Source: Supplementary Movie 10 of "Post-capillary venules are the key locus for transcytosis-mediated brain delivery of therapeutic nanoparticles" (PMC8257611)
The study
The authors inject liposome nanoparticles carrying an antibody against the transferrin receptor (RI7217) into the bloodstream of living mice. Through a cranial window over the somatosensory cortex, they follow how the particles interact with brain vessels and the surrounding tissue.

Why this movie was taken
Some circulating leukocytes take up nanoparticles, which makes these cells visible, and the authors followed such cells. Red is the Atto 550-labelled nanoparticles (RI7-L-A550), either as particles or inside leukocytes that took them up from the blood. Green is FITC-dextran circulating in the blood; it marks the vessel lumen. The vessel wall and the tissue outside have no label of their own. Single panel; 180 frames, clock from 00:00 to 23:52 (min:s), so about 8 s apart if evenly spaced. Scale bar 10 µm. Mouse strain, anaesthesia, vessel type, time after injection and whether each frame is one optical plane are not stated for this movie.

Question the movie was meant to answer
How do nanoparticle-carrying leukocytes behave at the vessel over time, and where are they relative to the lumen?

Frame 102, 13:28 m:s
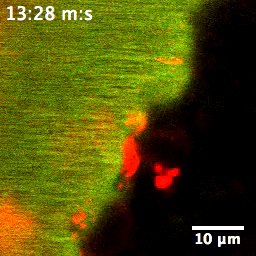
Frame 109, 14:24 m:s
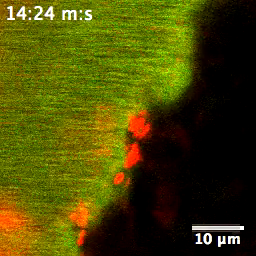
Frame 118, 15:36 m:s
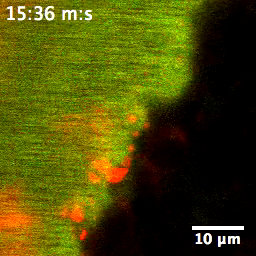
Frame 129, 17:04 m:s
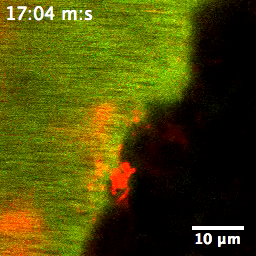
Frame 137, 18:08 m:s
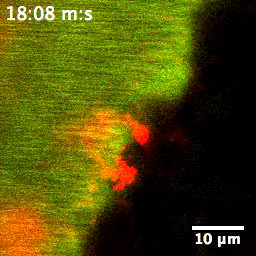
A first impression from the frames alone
Separate batches of escaped cargo end up in the same small tissue area. Seen: the body that breaks away at 12:48-13:28, the lobe that escapes at 18:08-19:20, the lone granule that dashes outward at 20:48-21:20, and the granules and arc at 23:04-23:52 all reach one area roughly 5 µm across. That area was dark at the start. The first two then blur and fade there, and the last arc stays. The notes record a shared path past the dark pocket but not a shared endpoint. Inference: the outer layers (basement membrane, mural or glial) may have a preferred gap or a corridor leading out of the plane here, so there would be a second gate after the endothelial one. A resident phagocyte collecting cargo, or later cells following an earlier trail, would look similar. It may also be only where the focal plane cuts the perivascular space.

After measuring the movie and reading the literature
Escaping cargo repeatedly takes one outer route
In one movie of one brain vessel, three of four nanoparticle-loaded bodies leaving the same stretch of wall followed one route into the tissue, and all four were last seen within 5 µm of each other, but the free space beside a neighbouring cell may be enough to explain it.

In this movie white blood cells loaded with red nanoparticles gather under a vessel wall, and bodies then set off into the tissue. The first reader saw these departures end in one small area and suggested a second gate beyond the endothelium.

What the test did first: treating the neighbouring dim cell and lower dark body as obstacles, the clustering of endpoints is only marginal, p = 0.05-0.12. Without obstacles it looked stronger, p = 0.006-0.02. So simple geometry may suffice, and the gate is unsupported by this file.

The departures themselves are real. For 90 frames almost none of the outer tissue was ever bright (0.4 of 640 µm²). Then four bodies left: P1 (frames 97-105), P2 (136-147), a single granule P3 (149-163) and P4 (173-180). The vessel bulge stayed registered within 0.25 px. All four were last seen within 4.8 µm of each other, with headings within 12 degrees. Three of four, P1, P2 and P4, share a footprint even more than 5 µm from the lumen (overlap 0.76-0.87); P3 does not (0.20-0.36).

Three further limits apply. The starts are as tightly grouped as the ends, so these are parallel tracks, not convergence. P4 was still creeping when the movie stopped. And the fates differ: P1 left sharp focus within 8 s and its glow was gone by frame 117, whereas after P2 a glow as bright as the resident cell held for about 3 min without fading. That could be cargo kept by the resident cell, a leukocyte just out of focus, or a process of the resident cell.

The best reading is ordinary leukocyte traffic at about 4-11 µm/min through the space between the wall and a resident cell. Whether the bodies are separate cells, what bounds the route and where they go in depth are untested, because nothing else is labelled and there is one plane.

The paper says only that loaded cells cross into the perivascular spaces of venules and, in review, that they do not accumulate there. Fig. 6 and Supplementary Fig. 1 show no shared cell route. Movie 7 marks a second free particle on a similar route; Movies 2, 8 and 9 show no escaping cells.

The nearest known result is 'hotspot II' in muscle venules, where three neutrophils left by one exit within 5 min; related exits lie beside mast cells and in lymph-node venules. What remains new is only the setting, a single cortical vessel.

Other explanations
1. A second gate in basement membrane, mural or glial layer (the first reader's inference). For: hotspot II precedents, P1's abrupt loss. Against: no outer layer imaged, nothing seen waiting at one, clustering p = 0.05-0.12 with obstacles. About 15%. 
2. The dim resident cell takes up or attracts cargo. For: after P2 a glow about as bright as that cell (37-41 against 27-32) and continuous with it did not fade for about 3 min; P3 crosses its outline; exit hotspots beside perivascular mast cells are published, fewer beside macrophages. Against: P1's glow vanished by frame 117; P2 resting just out of focus, or the cell's own process moving into plane, looks the same; cell identity unknown. About 15%. 
3. Focal-plane selection: cells leaving in other directions go unseen. Cannot be excluded and likely contributes to any reading. 
4. Drift or display artefact. Against: at most 0.25 px, zone dark for 90 frames. Under 3%.

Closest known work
Nearest: PMC6456621 (passages opened). Neutrophils stay over 20 min between endothelium and basement membrane, then exit at a preferred 'hotspot II'; three left by one within 5 min. Same: wall dwell, then successive exits by one route. Differs: stimulated cremaster, labelled cells, outer layer identified. 
PMC9672103 (passages opened): exit hotspots beside perivascular mast cells, commonly more than 3 consecutive neutrophils; TNF-inflamed cremaster. 
PMC9715433 (passages opened): T and B cells share outer-layer exit hotspots in lymph-node venules, 2.4-2.8 cells per site in 3 h. 
PMC3448630 (passage opened): venule segments with hot spots of neutrophil exit and larger pericyte gaps. 
PMC10674452 (opening only): neutrophils facilitate nanoparticle extravasation in tumours. 
PMC9608573 (passages opened): review citing the source; the passages found add nothing on leukocyte routes. 
Left as new: only the setting, one cortical vessel with nanoparticle-bearing cells. Searches for a brain equivalent found none, in open titles and abstracts only.

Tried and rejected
The refutation test named by the first reader (endpoints against random paths) was run: p = 0.006-0.02 without obstacles, weakened to 0.05-0.12 with them. The volume test with labelled membrane, pericytes, endfeet and macrophages cannot be run on this file. 
Drift rejected (bulge at most 0.25 px); 1-5 px x offsets from the dim outer region were not trusted because its signal changes. Zone bright from the start: rejected. Focus jump explaining P1's loss: ring and lumen steady at 105-106. 'First two fade': rejected for P2. Shared path: rejected for P3. 'Last arc stays': untestable, the movie ends. A check's overlap used looser masks; a check repeats it farther from the wall with similar values. Two script calls failed.

